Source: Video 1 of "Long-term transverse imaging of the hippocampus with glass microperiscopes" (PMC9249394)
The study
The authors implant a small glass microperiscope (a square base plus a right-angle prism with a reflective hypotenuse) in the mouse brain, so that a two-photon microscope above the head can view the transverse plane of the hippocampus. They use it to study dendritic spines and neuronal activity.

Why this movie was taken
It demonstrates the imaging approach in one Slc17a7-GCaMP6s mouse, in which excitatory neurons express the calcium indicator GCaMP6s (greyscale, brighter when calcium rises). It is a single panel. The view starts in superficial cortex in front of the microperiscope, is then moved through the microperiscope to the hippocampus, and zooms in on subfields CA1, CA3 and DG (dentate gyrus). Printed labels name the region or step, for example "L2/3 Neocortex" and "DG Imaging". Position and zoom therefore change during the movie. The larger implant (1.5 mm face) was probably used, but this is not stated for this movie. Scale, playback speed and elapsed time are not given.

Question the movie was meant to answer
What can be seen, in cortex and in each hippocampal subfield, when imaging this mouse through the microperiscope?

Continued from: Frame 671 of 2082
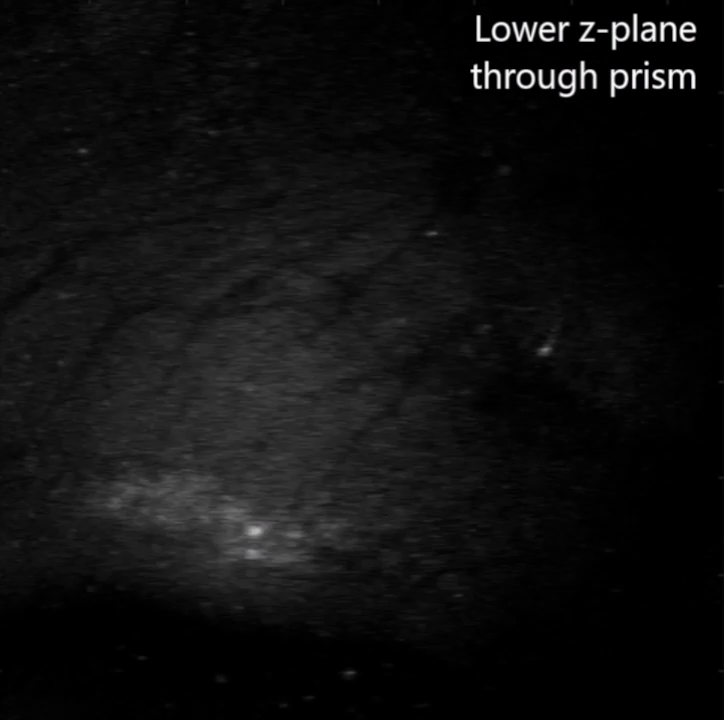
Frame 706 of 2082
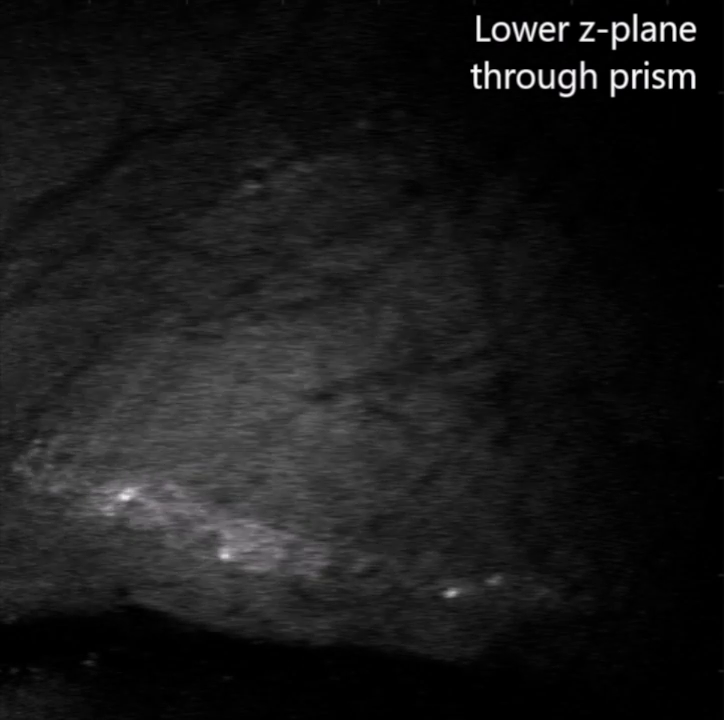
The hippocampal neurons appear in successive sheets as the focus moves deeper, strengthening the reading of the oblique band as a cell-body layer. The band sharpens and can be followed farther: a cluster of small, partly ring-like outlines, probably somata with dim nuclei, resolves at one end, and a row of soma-sized spots emerges along its line beyond the other. Neuropil now shows on both sides of it, as expected where dendrites and axons flank a hippocampal cell layer, though the subfield is still uncertain.

The paired somata seen earlier fade, the lower one first, while an immediate neighbour brightens and later dims. All keep their places, so this is probably replacement in depth; calcium changes could contribute but cannot be separated from it.

The spot with the thin tail and other isolated specks vanish abruptly as the layer sharpens, supporting a position nearer the glass. The dark, vessel-like lines also change course, as they would if different segments entered focus.

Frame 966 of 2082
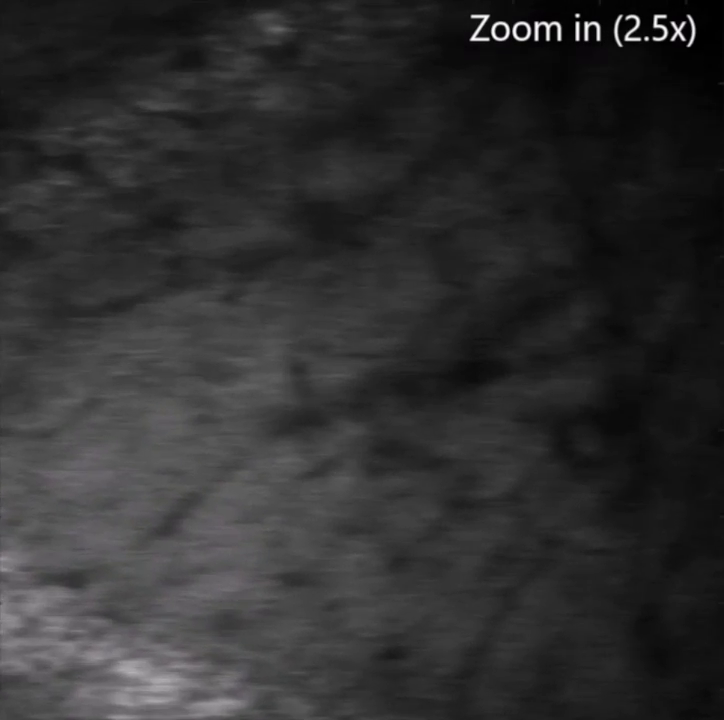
The hippocampal neurons now show sparse, staggered calcium signals, the first here that focus or motion does not readily explain. The printed labels identify the oblique band as CA3, with CA1 opposite and DG at the dim medial side, settling the subfield doubt. While the vessels and layer outlines hold still, a bright CA3 soma fades as a neighbour flashes, and a cell in the row running toward DG rises more than once. Near the end of the CA3 layer farthest from DG, one soma flashes strongly for a moment, and later another climbs to be among the brightest cells in the field. A CA1 spot lights and is gone, although its surroundings change little. Spiking probably drives these events; subtle depth shifts remain possible for small spots.

The CA3 and CA1 layers are grainy with packed somata, many probably with dim nuclei. The even neuropil between them is probably largely apical dendrites and the axons contacting them, crossed by dark vessels. DG granule cells are not resolved, perhaps because light is weak there or they lie at another depth.

The view then zooms in on this dendritic territory using one held picture, pushing both cell layers to the margins, so this part cannot report firing and their loss from view is not silence.

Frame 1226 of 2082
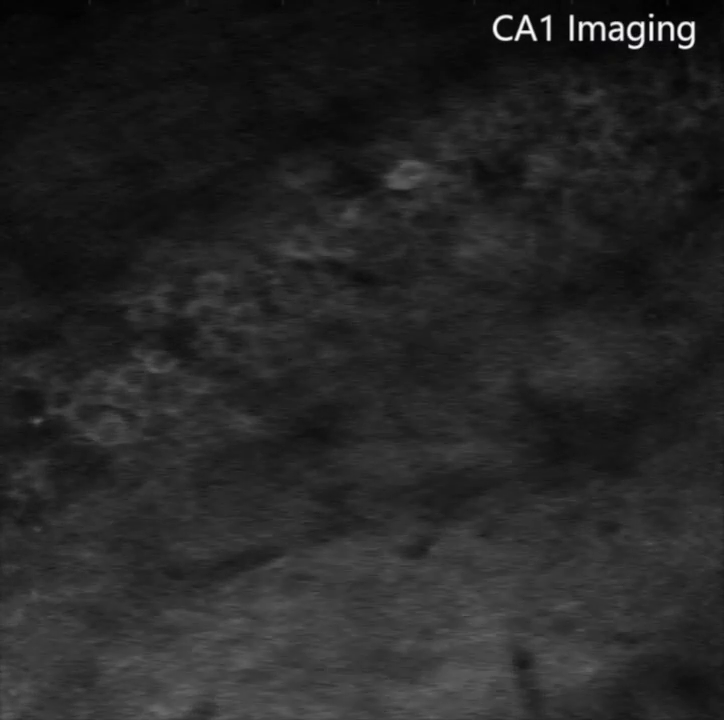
CA1 pyramidal neurons now resolve individually, and small, changing subsets take up calcium for moments at a time. As the view moves onto CA1, many packed somata appear as rings, because GCaMP6s fills the cytoplasm and is largely excluded from the nucleus. Intact rings argue for healthy cells, since filled nuclei often accompany GCaMP overexpression.

When the view settles, a soma at the far end of the layer lights with a long process, probably its apical dendrite, running toward the neuropil. Soon afterwards three widely spaced somata blaze together: one within the layer, one on its dendritic edge, and one lying in the neuropil beyond the layer whose processes run both toward the layer and away from it. This last cell is nearly invisible at rest and may be a displaced excitatory neuron. The dendritic-edge cell, probably the one already bright while the view was moving, flares again later and reaches its highest level, so it seems to have fired in several bursts. Other ring-shaped cells then flash one or a few at a time along the layer, each fading within a few frames, some with a lit dendrite.

The field drifts by only about two pixels as it settles, then holds to within a pixel while neighbouring rings and vessels keep their shape, so motion explains these events poorly. Spiking probably does; in other work, CA1 bursts can reflect place or behavioural state, which this movie cannot test.

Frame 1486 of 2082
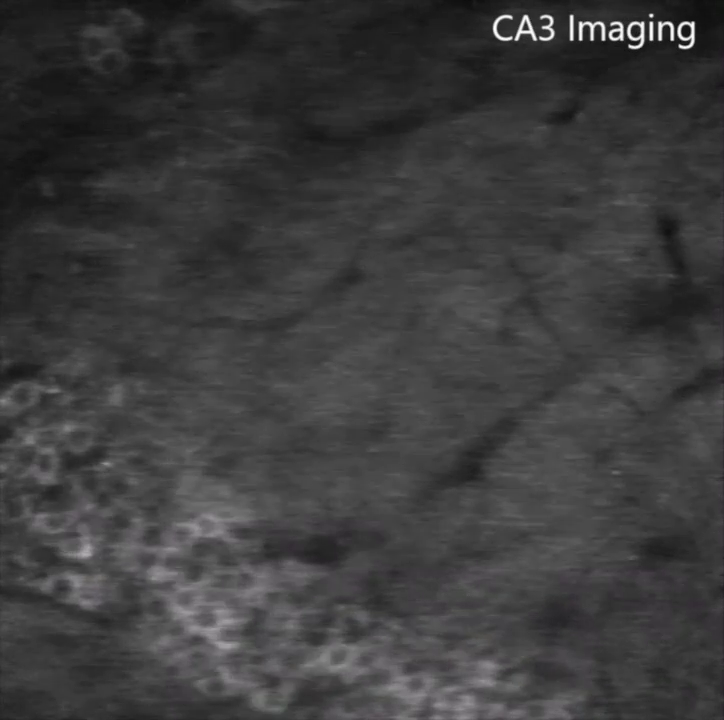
CA1 and then CA3 pyramidal neurons take up calcium in small subsets at different times. In CA1 the ring-shaped cell lit at the end of the last note fades and is lit again later, while other somata flash singly, among them one within the layer that lights strongly together with a branching apical dendrite. The cell on the dendritic edge that fired repeatedly before rises several more times, so a few cells contribute repeated events while most rings stay dim. Vessels and neuropil hold to about a pixel, so spiking probably explains this.

As the view moves off, the layer briefly leaves focus; then another CA1 soma is seen strongly lit with its probable apical dendrite, and is dim soon afterwards.

CA3 somata now resolve as packed rings, again mostly with dark nuclei. During the arrival, one soma after another blazes along the layer. Two adjacent somata on the DG side light together and decay, and then, at the opposite end, two neighbours flare and a third follows as they fade. Each returns to near the level of the layer within a few frames, after which the layer is quieter, with a diffuse glow on the dendritic side, perhaps active dendrites or an out-of-focus cell. In other work, CA3 cells excite one another through recurrent axons; neighbours lighting together or in quick succession would fit that, but shared input would look the same.

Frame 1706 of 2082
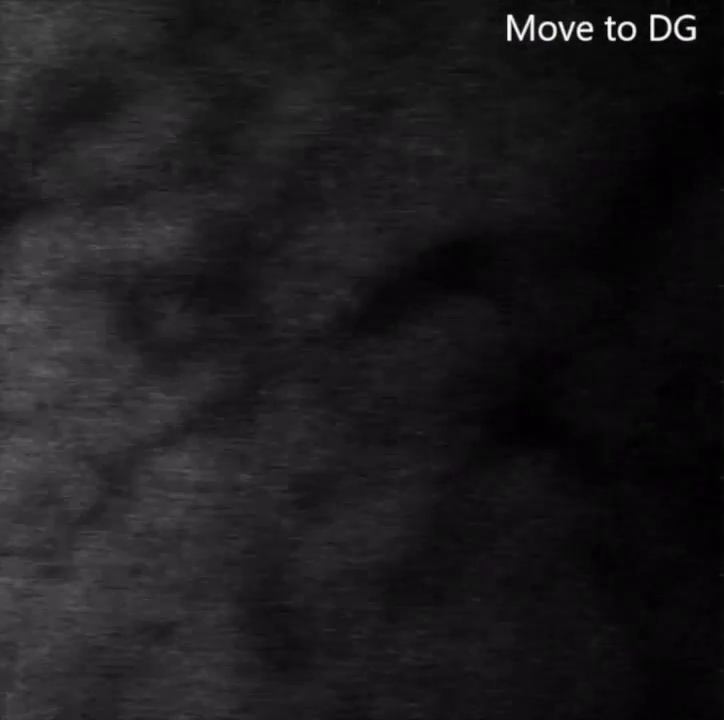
CA3 pyramidal neurons keep taking up calcium in small, changing groups. A soma on the dendritic edge of the layer and a weaker one nearer its outer edge flare first, and the outer one flares again. Later several neighbouring somata blaze together, with thin processes, probably their dendrites or those of nearby cells, lit on the dendritic side, and all return close to baseline by the next sampled moment. Two further groups of different neighbours follow soon after. Through these flashes the vessels and rings keep their shape and position to within a pixel, so focus or motion explains them poorly and spiking probably drives them. Shared mossy-fibre input or recurrent excitation would fit, but neither is tested.

Across the neuropil, near the ring-shaped cells probably belonging to CA1, an isolated soma lights with a thin process and is gone by the next sampled moment. Here the fine vessels do alter slightly, so a small focus shift may contribute.

The view then moves toward DG, carrying CA3 and its vessels away together. Cells and neuropil first brighten together in one jump, probably from raised laser power or display range, then the tissue becomes dim and blurred. Broad dark bands are probably vessels or their shadows. No granule-cell somata resolve yet, so DG's darkness cannot be read as low activity.

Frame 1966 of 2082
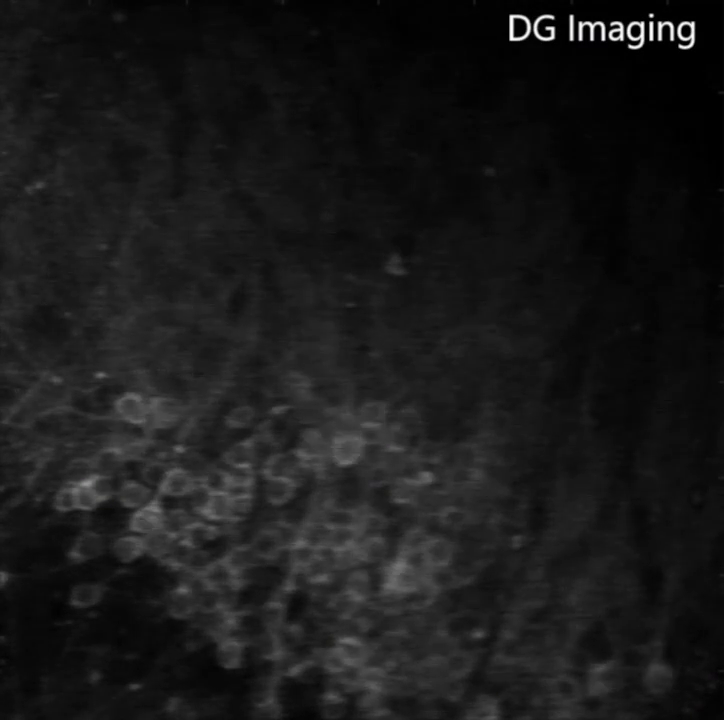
Dentate granule cells now resolve as the focal plane is changed, forming a densely packed layer of small, ring-shaped somata. Their dark nuclei suggest intact GCaMP6s exclusion, as in CA1 and CA3. Their absence until this depth shows that the wrong focal plane had hidden them. The even, dim tissue on one side is probably the molecular layer, since faint processes, likely granule-cell dendrites, run into it from the layer. The darker side, with scattered rings and thin processes, is probably the hilus.

During refocusing a soma in the layer and another at the hilar edge, with a dendrite-like process, look bright. Both drop at the change from focusing to steady imaging, so this is not clear evidence of calcium decay.

Once the plane settles, individual cells do flash. A soma near the far end of the layer brightens about threefold with a thin process lit above it, falls back, and rises again more weakly later. A ring-shaped soma toward the molecular layer brightens in between, and then a larger soma in the layer and one nearer the hilus rise together and fade within a few frames. Tissue in the molecular layer stays in register to within a pixel, so spiking probably drives these signals. Most rings stay dim, which fits the sparse granule-cell activity reported in vivo (PMC12697386).

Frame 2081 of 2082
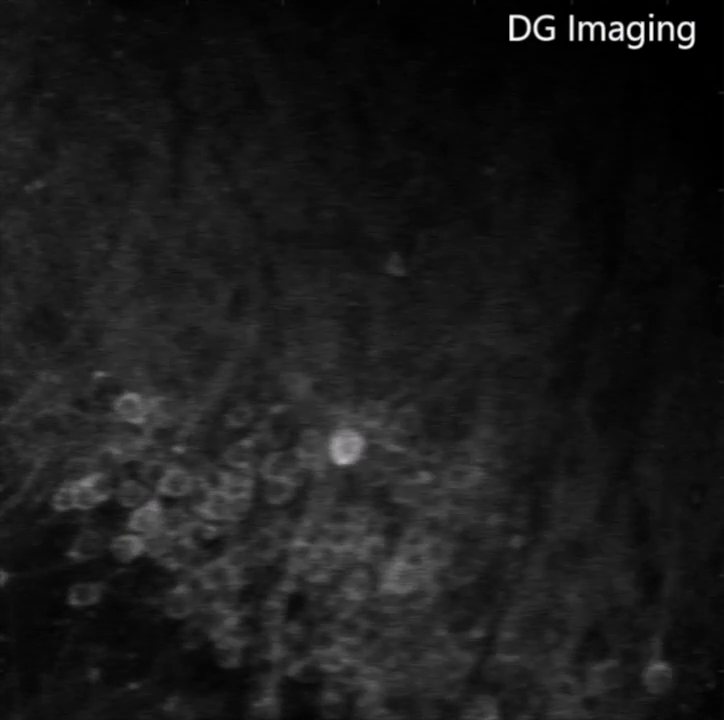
Dentate granule cells keep firing in small, changing subsets, and some cells now do so repeatedly. A soma at the molecular-layer edge lights twice, briefly, beside a larger one. The hilar-edge cell climbs in several steps to nearly three times its resting brightness and has fallen back to a faint ring by the end. Its likely dendrite, branching toward the molecular layer, brightens with it, as does an adjoining ring-shaped soma, which could be a second active cell or partly glow from that dendrite. The larger soma rises and falls several times, peaks near the hilar-edge cell's maximum, drops almost to baseline as that cell decays, and then rises again at the very end. Its late brightness is thus a new event and not a slow decay.

At a few moments several scattered somata are raised together, but most rings hold their shape and brightness. The molecular layer stays in register to within a pixel, so motion explains the main events poorly and spiking probably drives them; one brief shared dip does coincide with a small change in the tissue and may be movement. Strong inhibition, known to outweigh excitation in granule cells (PMC12697386), would favour such sparse firing, though it is not tested here. Individual somata and their activity have thus been resolved in cortex, CA1, CA3 and DG.

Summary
Excitatory neurons here report spiking through GCaMP6s: spikes admit calcium, and the indicator brightens and then decays. No time scale is given, so times are frame numbers. In layer 2/3 (1–197), a few cells brightened in their own episodes, and once a dozen or more lit together (57–65). The widening that follows (about 201–305) shows one held picture and cannot report activity. Cortex then changed through focus and translation (309–541), and blackness over the prism carried no information about activity. Hippocampal tissue probably emerged as focus passed beyond the glass (by 656). CA3 and CA1 cell layers flanked a neuropil probably rich in dendrites, with staggered signals (709–901) before a zoom on another held picture. CA1 somata flared singly, repeatedly in one cell, and once as three together (1141–1329). CA3 cells flashed singly, in neighbouring pairs and as local groups (1417–1605). Granule cells resolved by 1889, and small subsets produced clear transients, some repeatedly (1925–2081). Most cells stayed dim at any moment. Spiking probably drives the clearest events, because neighbouring rings and vessels held steady. The movie does not test how these regions signal to one another.

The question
The movie answers clearly for individual neurons. Separate somatic calcium events are seen in layer 2/3, together with one joint event. One overview contains the CA3 and CA1 layers, intervening neuropil and vessels, with DG dim (706–901). On zooming, ring-shaped somata, dendrites of the active cells and separate calcium events resolve in CA1, CA3 and DG; the last frame shows granule-cell rings, a bright soma and fine processes.

It answers only partly for activity. Subfields are viewed one after another, briefly and with changing focus and brightness, and both zoom steps are still pictures, so firing rates cannot be compared. Spines are not resolved, and cell types and behaviour are unknown.

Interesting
1. Groups of cells flashed together: a dozen or more in layer 2/3 (57–65) and neighbouring CA3 somata with lit processes (1553, then other groups at 1561 and 1573). CA3 cells could share mossy-fibre input or excite one another through recurrent axons; the cortical group could reflect a change in behavioural state. I am confident of the joint brightening, because vessels and rings stayed in place to within a pixel, but the causes are guesses. Longer recordings with behaviour tracked, then single-cell optogenetic stimulation, would test them.

2. In DG, a hilar-edge cell built up to one large peak and decayed, while a larger soma nearer the molecular layer rose and fell several times and was bright again at the end (1997–2081). They could differ in input, calcium buffering, age or cell type. The different time courses are fairly certain; the explanation is a guess. Repeated imaging with birth-dating, Prox1 staining and, if possible, paired electrical recording would help.

3. A dark strip without visible neurons separates cortex from the implant-edge band; it widens during refocusing and then holds its width (309–491). It could be optical shadow or neuron loss. I favour shadow, with low confidence. Post-mortem NeuN and GFAP staining, and a second structural label imaged in vivo, would distinguish them.

